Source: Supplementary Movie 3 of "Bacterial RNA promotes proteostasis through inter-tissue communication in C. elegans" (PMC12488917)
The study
The authors rear C. elegans on agar plates with different E. coli strains as food, OP50 (a B strain), HT115 (a K-12-derived strain) or mixtures of the two, and compare lifespan, brood size, development, movement in old age and protein aggregation in muscle.

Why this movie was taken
It is one of four movies of wild-type worms of advanced age, one per diet (OP50, HT115, 1:1 mixture, 1:10 mixture). This one is the 1:1 OP50:HT115 mixture. It is a single view in what looks like transmitted light, with no fluorescent marker and no labels. The exact age is not given for the movie; the related movement test used worms 18-20 days old, touched gently with an eyebrow hair and scored as paralysed if they responded but did not move. Whether worms are touched in this movie is not stated. Experiments were done at 20 °C. Frame interval, playback speed and scale are not given. The last frame shows no clear detail.

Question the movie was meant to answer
How, if at all, do old wild-type worms reared on the 1:1 mixture move?

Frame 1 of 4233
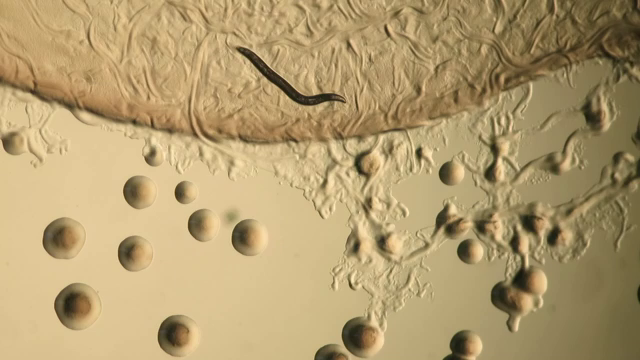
The system is an old *C. elegans* hermaphrodite (presumably, as in standard lifespan work) and the bacteria it lives on. The worm crawls when motor neurons excite body-wall muscle on one side and, through GABA neurons, relax the other, so that bends travel along the body and push against the surface. The pharynx pumps in *E. coli* and grinds it to feed the intestine. In ageing worms generally, muscle and motor-neuron function decline and proteins aggregate in muscle; the movie asks how much movement remains after life on the OP50:HT115 mixture.

One worm now lies on the lawn near its thicker rim, with food all around it. Its body holds a shallow bend rather than a full crawling wave. Its more finely tapered, paler-tipped end, probably the head, lies closer to the rim. The body looks dark because its contents, probably mostly gut granules, block transmitted light. Worms have furrowed the lawn, and bacteria have grown into branching trails and round colonies beyond it, probably seeded in part by worms carrying cells outward. These tracks record past crawling, but not when or by which worm. A single posture cannot separate resting from paralysis, so movement remains to be tested.

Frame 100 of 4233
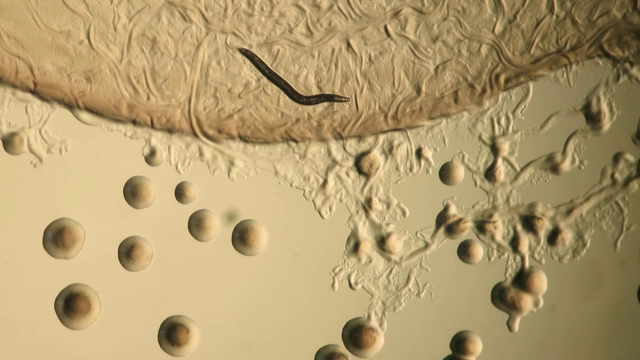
The worm is not paralysed: nerve and muscle are still bending one end of its body, while the rest hardly joins in. The end nearer the rim starts curved toward it, straightens, hooks away, then swings back toward the rim before straightening again. Repeated reversals like these fit head foraging, in which head motor neurons contract neck muscle on alternate sides, so this end is probably the head. Its paler tip agrees, since the pharynx holds few of the dark granules that fill the gut.

Behind it, the body keeps its single bend, and no full wave travels along it. Both ends shift by only about 2% of body length in the direction of the swinging end, so the worm may be creeping forward. No probe is visible, so the swings look spontaneous. In ageing worms generally, head movement can outlast crawling (PMC5770877), but a young worm dwelling on food also does little else, so weak body muscle is not yet shown.

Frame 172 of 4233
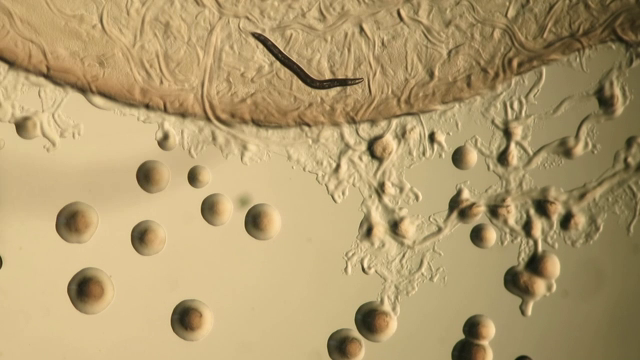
The worm's head keeps making small swings while its body stays in place, so its nerve and muscle activity still produces no travelling wave. The head tip lifts slightly away from the rim, and in the last frame it points a little further that way than at the start. The tail and the mid-body bend keep their places relative to the colonies and furrows. The worm's apparent shift late in the interval is the whole plate moving, and the slight creep I suggested earlier has not continued.

As the plate moves, a blurred shadow falls over the agar on the tail side. It is probably a tool or hand above the plate, perhaps an eyebrow hair being brought in, but nothing touches the worm yet. In *C. elegans* generally, a jolt to the plate can excite the touch receptor neurons and trigger reversal. No reversal follows here, but the jolt may have been too gentle to trigger one, so this says little about touch sensing or body-wall muscle.

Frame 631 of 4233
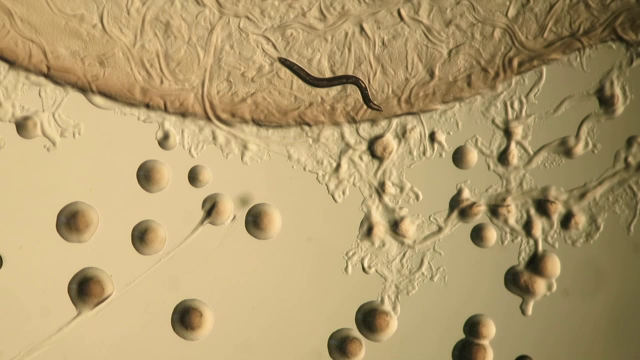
The worm's body-wall muscle now moves the whole animal, so it can still crawl. A fine probe, probably the eyebrow hair, reaches the tail, though contact cannot be confirmed. The body stays put while the probe withdraws and reaches the agar among the colonies. The worm then advances, slips back slightly and moves forward again, covering about a quarter of its body length in all. The swinging end leads, supporting its identification as the head. A second bend has formed behind it, giving an S-shape.

In *C. elegans* generally, gentle tail touch excites the PLM neurons, which promote forward crawling through command interneurons and B-type motor neurons. That fits this direction, but the delay leaves spontaneous movement or agar vibration possible. The slow, broken advance may reflect weakened muscle or weak neural drive, or simply staying on food. The new streak through two colonies is the probe's scrape, not bacterial growth.

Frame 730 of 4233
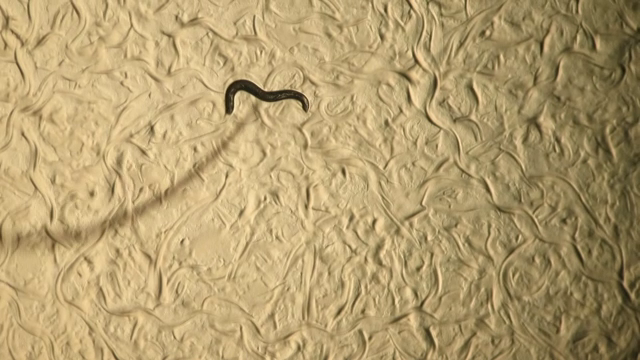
The first worm pauses: it holds its S-shape and makes only small swings of the head tip, while its tail hardly shifts. It stays in view for only a few dozen frames more, too briefly to tell whether the forward bout has ended or is only interrupted. The plate then moves, carrying it out of view and bringing in what is almost certainly a second worm, deeper in the lawn. Its position and posture should not be read as the first worm's travel.

This second worm is also not paralysed. Its tapered end starts nearly straight, then curls progressively into a hook, while the opposite end stays bent and the body keeps its place among the furrows. Muscle on one side of the moving end is probably contracting in a local bend, without a wave that pushes the animal along. That end is probably the head, by the reasoning used before.

The curl begins before the probe appears, so it is spontaneous or follows the plate's movement. The probe now hangs out of focus near the body, and contact is not evident, so the touch response is still untested in this worm.

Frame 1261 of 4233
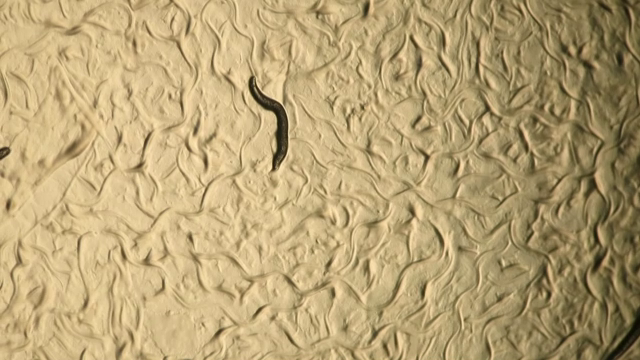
The second worm now crawls, so its earlier local curl did not mean that its body-wall muscle had failed. Its head straightens and begins to extend first. The probe then comes into sharp focus at its hooked rear end, so a touch to the tail is likely, and only afterwards is the tail drawn out of its groove. Both ends then travel about 0.6 of a body length the same way, with the tail following the curve the mid-body had occupied, as expected when bends pass along the body and push against the lawn. In *C. elegans* generally, tail touch promotes forward crawling through PLM, so touch may have strengthened a bout that had just begun by itself.

The plate then moves, bringing in what is probably a third worm, and the probe comes into focus at one end of it. The body at first gives no visible response. Later, with the probe again hanging low beside the body, the far end is thrown sideways out of its groove within a few frames, folded back on itself, while the touched end stays put. That could be a sharp muscle contraction, but a drag by the hair as it is pulled away would look the same. The fold then only opens slightly, and no crawling follows so far, so muscle control in this worm is not yet shown.

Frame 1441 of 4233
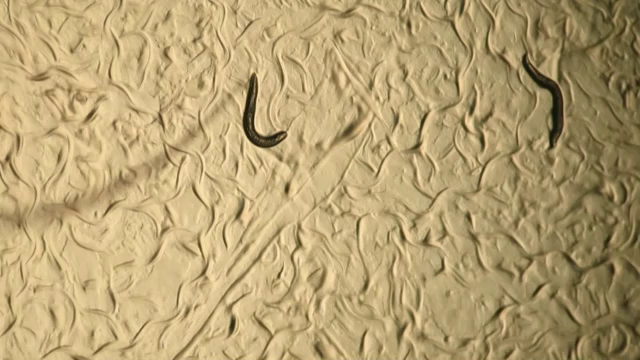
The third worm still does not crawl after the probable touch. Its far end, the presumed head, slowly opens its slight hook, while the mid-body bend and opposite end stay fixed against the lawn furrows. This slow opening could be weak muscle work or a displaced body easing back, since the hair may have dragged that end aside. No bend travels backward, so no thrust is produced, and a delayed crawling response is now less likely. Weak body-wall muscle, weak drive from motor neurons or a simple pause all remain possible. The behaviour would be hard to separate from the assay's 'responds but does not move' category, but the movie gives no score.

The plate then shifts, bringing in the neighbour whose tip was already at the edge of view. That tip has barely moved relative to the lawn. The neighbour holds a J-shaped bend beside the scraped tracks, and an out-of-focus probe is probably approaching. It is almost certainly not the second worm: it already lay beside the third worm when the plate first arrived, only tens of frames after the second worm left view on another stretch of lawn. Its touch response is untested here.

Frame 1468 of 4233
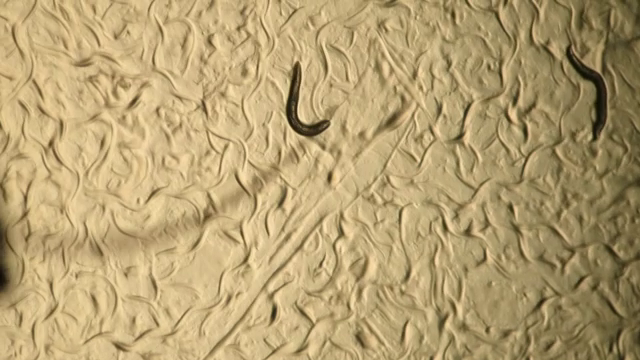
Neither worm moves itself over this interval: their apparent travel is the plate being shifted, because the furrows and scraped tracks move with them by the same amount. The neighbour keeps its J-shaped bend and the third worm its shallow S, with no clear head swing and no bend travelling along either body.

Holding a bend takes little effort on a soft lawn, where furrows and surface tension can keep a slack body in place, so a fixed posture does not show sustained muscle contraction. It does not show paralysis either, since the interval is only 27 frames and old worms in general rest for long periods.

The plate's movement evokes no visible escape. In *C. elegans* generally, such vibration can excite the touch receptor neurons, but a smooth slide may be too weak a stimulus. The probe stays out of focus, so it is probably still above the lawn, and the neighbour's touch response remains untested here.

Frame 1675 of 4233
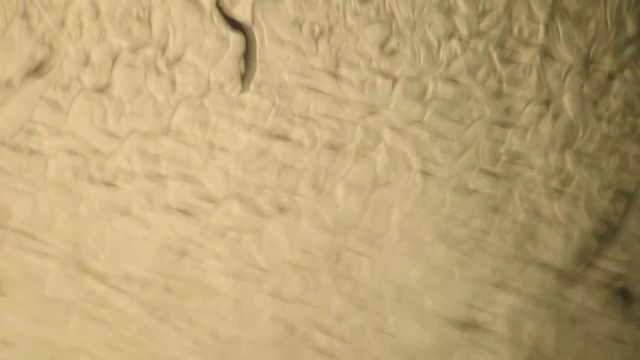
The neighbour responds weakly at most: it draws its hooked end back slightly, slides a few per cent of its body length toward its straighter end, then stops. The probe comes into focus beside the hooked end, so touch is likely though contact is not certain. The shift begins around then, is complete soon after the probe leaves, and the new posture holds until the plate moves.

In *C. elegans* generally, anterior touch drives backing through ALM and AVM neurons and A-type motor neurons, whereas posterior touch drives forward crawling through PLM neurons. Either could move the worm away from the touched end, and I cannot tell which end is the head. A push from the hair could also explain the shift. If it is a true response, sensing and some muscle work remain, but no sustained wave follows.

The third worm keeps its S-shape while the plate carries both animals, giving no sign of a late touch response.

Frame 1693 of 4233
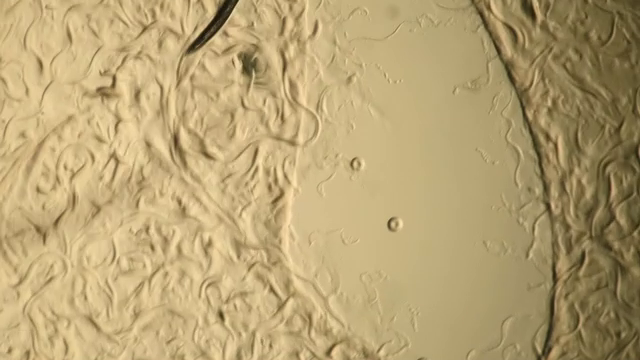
No worm visibly crawls over this interval. The plate slides, the worm from the previous view leaves it, and a dark-bodied worm comes in beside a bare patch within the lawn, with bacteria on both sides of the gap. It is a new subject, not the third worm or its neighbour, since it lies several body lengths from them, so its posture cannot be read as their response.

This worm holds a shallow S with its upper tip slightly hooked, so its dorsal and ventral body-wall muscles are producing little of the alternating curvature that crawling needs. Its lower tip keeps its place against the nearby furrows while the plate carries both, so the worm gives no sign of escaping the jolt. A curved groove continues from that tip, suggesting a path it or another worm once took, though not when. A tool passes out of focus, with no contact seen, so touch sensing is untested and rest cannot be told from paralysis.

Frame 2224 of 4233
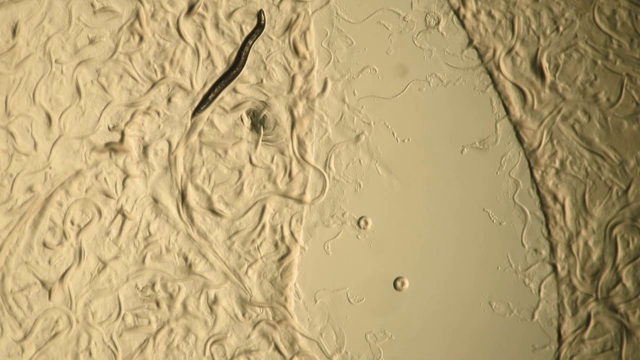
This worm is not paralysed: neurons and muscle still bend one end, but they produce very little travel. The end away from the groove tilts toward the bare patch, then swings back and becomes more upright, while a bend deepens just behind it. This resembles the head foraging seen in the first worm, so that end is probably the head.

The probe comes into sharp focus across the opposite end more than once, so that end is probably touched, and it leaves fresh scrapes in the lawn. At the first of these contacts, the body straightens and slides about 5% of its length toward the groove, then largely stays there. If the swinging end is the head, this was slight backing, the opposite of the forward crawling that PLM-mediated tail touch generally promotes. A drag from the hair could explain it at least as well as muscle. No sustained wave follows, so weak muscle, weak neural drive and resting all remain possible.

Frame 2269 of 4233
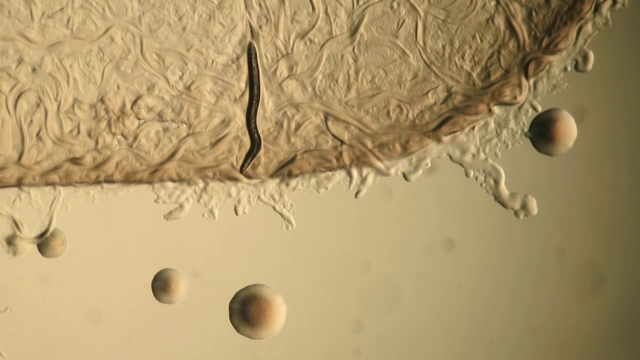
This worm shows no movement of its own: once the plate brings it into view at the lawn's thick rim, both ends, the rim and the nearby colonies shift together, and its posture stays the same. It is probably a new animal, because the colonies and branches beyond this part of the rim differ from those beside the first worm. The sliding plate draws no visible escape and no probe appears, so touch sensing is untested here.

A long, smooth groove runs straight into the end facing the lawn's interior, so this worm probably crawled along it. If it went forward, the head is the bent end at the rim, where food is thickest; backing would put it at the other end. A crawling worm's body follows its own bends, so the gently curving groove suggests shallow waves. In ageing worms generally, bends can become shallower as neuromuscular function declines, but the groove is undated and may have been made earlier or by another animal.

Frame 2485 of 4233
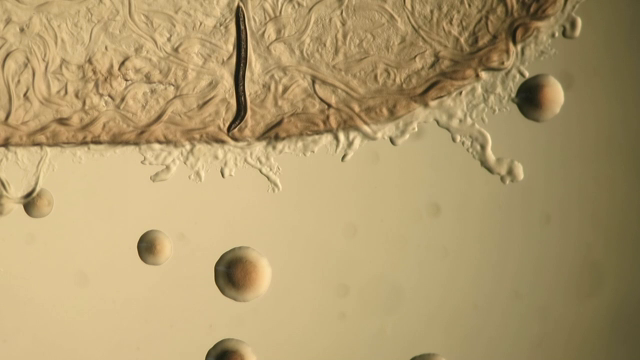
This worm does not crawl away from a probable touch, so any sensory signal is not turned into useful propulsion here. The probe comes into focus at the end facing the lawn's interior, then lifts away. Contact is likely but not certain. Allowing for the plate's movement, the worm's body keeps its place against the rim and colonies, with the same bend near the rim and no travelling wave.

An escape from that end should carry the worm toward the rim whichever end is the head: PLM would drive it forward if the tail was touched, and ALM and AVM would drive it backward if the head was. Instead, the rim end at most draws back a few per cent of body length late on, toward the touched end. That slight shift could be weak local contraction, and is too small to show an evasive response. Failed touch sensing, weak command or motor-neuron drive, weak muscle and contact too light to detect all remain possible, so paralysis is not established.

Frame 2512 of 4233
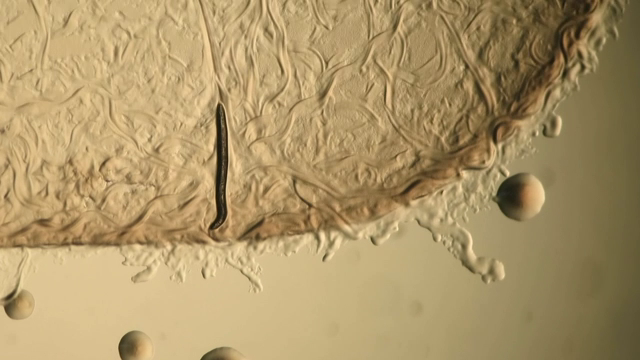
This worm still does not crawl, so the probable touch has produced no delayed escape so far. The plate carries the worm, rim and colonies together, and against them the body and the end facing the lawn's interior keep their places. No bend travels along the body, and no probe is in view.

The only possible activity is at the rim end, where the tip draws back by about 3% of body length, leaving a short strip of groove between itself and the rim. Because the interior end does not move further into the lawn, this is not whole-body backing. A few muscle cells near the tip may be tightening the bend there, which would weakly support the local contraction I suggested before, but the change is close to what I can measure.

In *C. elegans* generally, touch responses begin within about a second. A true late response is therefore unlikely, although rest, weak neural drive and weak muscle remain indistinguishable.

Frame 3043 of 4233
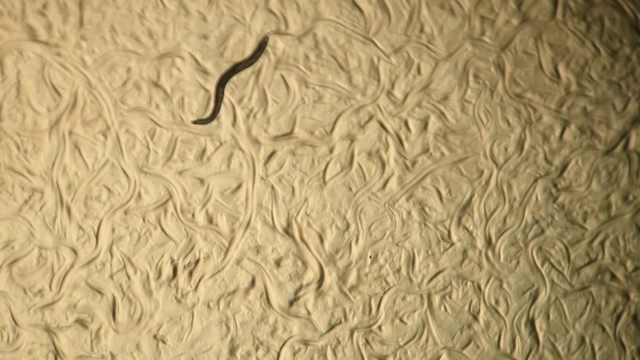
The rim worm is not paralysed: its neurons and muscle swing the rim end and creep the body slightly forward after a second, clearer touch. The rim end first straightens from its hook with no probe near. The probe then comes into focus at the interior end, which bends toward the hair and shifts with it, so contact is nearly certain, though the bend may be the hair's drag. Soon afterwards, shallow bends form in the body, and the rim end swings to one side and then back. These alternating bends fit head foraging, so the rim end is probably the head.

From then on, the interior end, presumably the tail, moves about 5% of body length toward the rim, leaving empty groove behind it, and the rim end gains slightly more. This is the direction PLM-mediated tail touch generally promotes, and the timing fits a touch response. It stays weak, however, and soon stalls, and the head was already moving. Weak drive, weak muscle or staying at the food-rich rim could each limit travel.

The plate then brings in a worm deeper in the lawn. That stretch looked empty when the plate swept past it earlier, so this animal has probably crawled in since. Its S-shape fits a crawling posture.

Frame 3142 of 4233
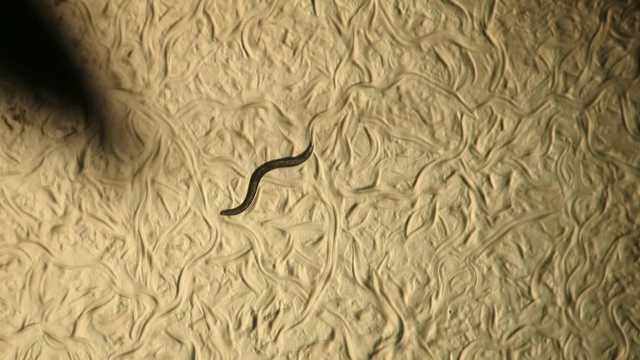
This worm is crawling: its motor circuit sends bends along the whole body, and its body-wall muscle turns them into thrust. Measured against the furrows, which the plate shift displaces early on, both ends move about half a body length in the same direction. The leading end hooks to one side, straightens, swings to the other side, then turns partly back, while the trailing end follows through successive curves and leaves an empty groove. This is the movie's clearest travelling wave, and it supports reading the earlier S-shape as a crawling posture. The leading, swinging end is probably the head, so B-type motor neurons are probably driving forward movement.

The probe appears only at the end, out of focus and ahead of the worm, so it did not start this bout by touch. Spontaneous crawling or arousal by the moving plate could explain it. This worm has kept coordinated propulsion, unlike some of the others so far, but its speed and its touch response remain unknown.

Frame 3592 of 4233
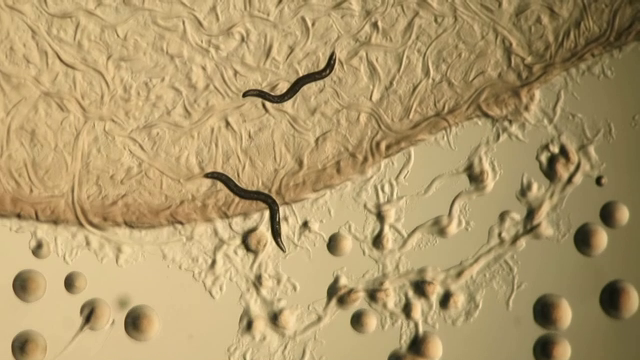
This worm keeps crawling and turns: its motor circuit still sends bends along the whole body, and both ends move about one body length with the presumed head leading. The probe comes into sharp focus lying along the body with its tip past the tail. The tail half is then thrown sideways out of its groove within a few frames, so contact is nearly certain and that displacement is probably the hair's drag, not muscle. The worm goes on forward without pausing and curves away, with no reversal. Touch along the hind body generally promotes forward crawling through PLM, and turning can suppress touch-evoked reversals (PMC10617738), but the worm was already crawling, so how much the touch added is unclear.

The plate then sweeps to two animals near the rim. One straddles the rim beside the same scraped colonies as the first worm. Its inner end lies where the first worm's mid-body had been, with the groove behind it, so it is almost certainly the first worm, which has crawled about half a body length outward while unseen. The other, deeper in the lawn, may be the second worm: the second worm's former place now lies empty, about two and a half body lengths farther in. Both hold their postures here too briefly to separate rest from paralysis.

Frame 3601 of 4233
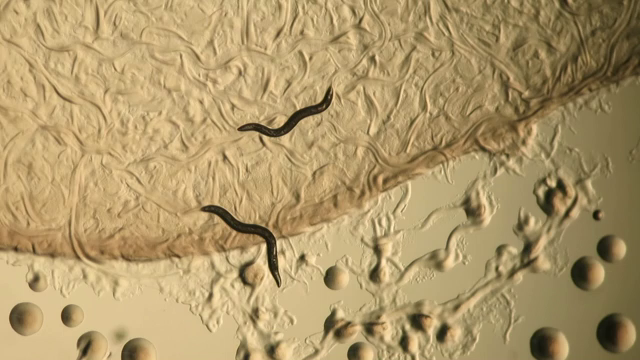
Neither worm crawls over this short interval: the plate carries both animals along with the rim, furrows and colonies, and each keeps its S-shape with no bend travelling along the body. The deeper worm may be making a slight local movement, as the tip facing away from the rim goes from faintly hooked to straighter and reaches about 2% of body length further along the lawn. That would fit a few muscle cells relaxing on one side of a foraging head, but it is close to what I can measure. The straddling worm's outer tip shifts by a similarly marginal amount.

If the straddling worm is the first worm, as its place and groove suggest, its outer end is the head, since that end swung and led the earlier advance. It would then be facing the sparser bacteria beyond the rim, with its tail in the groove it has left. No probe is in clear view and nine frames are too few to separate rest from paralysis, so nothing is learned here about touch in either worm.

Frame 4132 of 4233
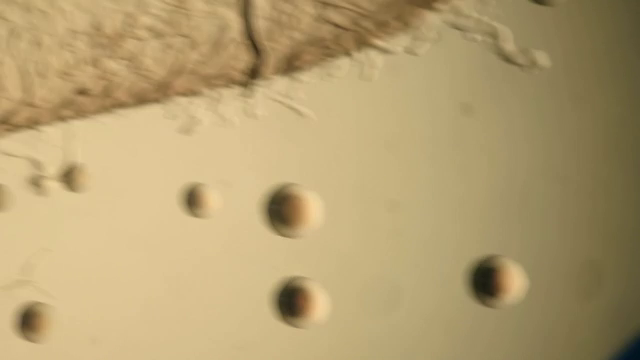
Both worms near the rim can move themselves, and both go forward after tail contact. The straddling worm first backs by about 17% of its length, its outer end hooking as it is drawn in. The probe comes into focus across its inner end during this backing and again after it stops. The worm then reverses direction: the outer end swings to the other side, bends follow, and the inner end is drawn about 0.4 of a body length forward, about a fifth beyond where it began. This fits PLM-mediated tail touch switching the circuit from backing to forward drive, with the outer end as the head, as expected if it is the first worm. The advance then stalls, so drive or muscle may be weak, or the worm may simply have stopped.

The deeper worm swings its head but hardly travels until the probe comes into focus across its trailing end. It moves off within a few frames and crawls about 0.8-0.9 of a body length, with bends along the whole body. This is the movie's clearest touch-linked crawl, though force and contact itself are not measured.

The plate then sweeps past the third worm, still in the same place and S-shape, to the rim worm seen earlier, blurred by the sweep.

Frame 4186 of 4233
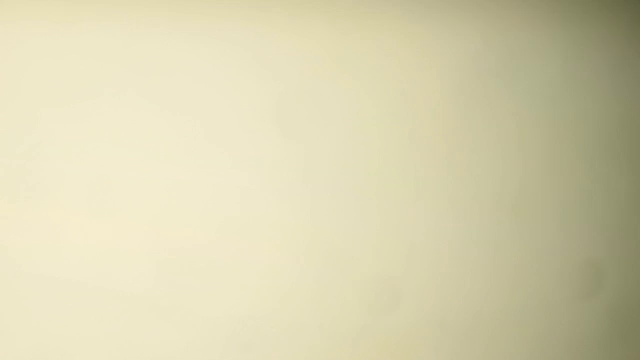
The rim worm, back in view, does not crawl before the plate is taken away. It is the same animal as before, judging by the groove, branches and colonies around it. Its tail end now lies about a sixth of a body length further along the groove and its head tip has crossed the rim onto sparse bacteria, so it kept creeping forward while unseen. Here its visible tip keeps its place while the plate is nearly still, and no bend travels along the visible body. No probe is seen, and so brief a pause cannot separate rest from paralysis. The field then goes dark and bright without detail, as expected if the plate is removed.

Taken together, some old worms on the 1:1 mixture can still crawl, while others mainly swing their heads or make short advances. Differences in body-muscle strength, neural drive or arousal could explain this. Matching the lawn's landmarks shows that some late views are revisits, so views should not be counted as separate animals, and this movie alone cannot show a diet effect.

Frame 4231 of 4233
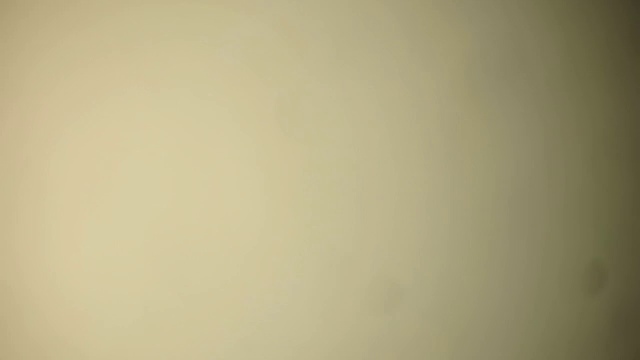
No worm, lawn or furrow is in view over this interval, so the movie gives no further evidence about movement or touch response. The field only dims, which is a change in lighting or camera exposure and not bacterial growth or a worm passing through. The two faint smudges stay fixed throughout and are probably dirt in the optics, so they should not be read as motionless worms. This fits the earlier suggestion that the plate has been taken away.

The rim worm's last stillness should not be counted as paralysis, since it had already crept forward. The movie's answer rests on the earlier views: some old worms on the 1:1 mixture still send bends along the whole body and crawl, so their motor circuit and body-wall muscle still work together. Why others made only head swings or short advances remains open.

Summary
*C. elegans* crawls when motor neurons contract body-wall muscle on alternating sides, sending bends along the body that push against the lawn. In these old worms, that system works to differing degrees. Times are frame numbers, as the interval is unknown. A fine hair is brought to one worm after another, several in succession, so the movie looks like a touch test.

The first worm swings its head spontaneously (1–172), advances about 0.3 body length after a probe reaches its tail (by 631), and crawls about half a length more while unseen. A second worm first curls locally, then crawls 0.6 body length around a likely tail touch (730–1261). The third never crawls in view and lies in the same place and posture some 2,800 frames later. Its neighbour shifts slightly at a touch (1468–1675). A worm beside a gap in the lawn swings its head but slides only about 5% (1693–2224). A rim worm does not crawl after one touch and creeps 5–8% after another (2269–3043). A worm deeper in the lawn crawls with full travelling waves, is touched and turns (3043–3592). Back at the first site, what is almost certainly the first worm backs, then goes forward after tail contact and stalls. Another, possibly the second worm, crawls 0.8–0.9 body length once touched (3601–4132). The rim worm reappears slightly further out, and the plate is then probably removed (4133–4231).

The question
Partly answered. Old worms on the 1:1 mixture can still move, but unevenly. Landmarks in the lawn show that at least six, probably seven, animals were filmed and several were revisited. Some send bends along the whole body and crawl, most clearly at 3043–3592, also at 730–1261 and 3601–4132. Others mainly swing the head or make short shifts (1261–1675, 1693–2224, 2269–3043), which would be hard to separate from the assay's 'responds but does not move' category. Touch was often likely because the hair came into focus on the body, but its force is unknown, and some sudden displacements may be the hair's drag. Frame interval and scale are missing, so neither speed nor a scored paralysed fraction can be given. With no other diet shown here, the movie cannot show a diet effect.

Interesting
1. Several worms swing the presumed head while the body makes no travelling wave (1–172, 1693–2224). In ageing worms generally, a frail stage that moves only head or tail follows one that crawls when prodded (PMC5770877). Head circuits or muscle may outlast body propulsion, or the worms may simply be dwelling on food. The pattern is fairly sure, the cause is not. Test: calcium imaging of head and body muscle on and off food, with optogenetic muscle activation.

2. Similar touches give very different outcomes: a prompt crawl in one worm (3601–4132), backing that changes to forward movement in another (3601–4132), and little or nothing in others (1261–1441, 2269–2512). Sensing, command drive or muscle could differ, or contact was lighter. Confidence in the cause is low. Test: calibrated touch while imaging PLM and ALM, then direct activation of command interneurons.

3. Bacteria form colonies and branching trails beyond the lawn (frame 1), probably seeded partly by worms. Carriage or survival through the worm could favour one strain, making the local diet differ from 1:1. The seeding is plausible, the strain bias pure speculation. Test: strain-specific PCR or differently marked strains, comparing lawn, rim, colonies and gut, with worm-free plates as controls.

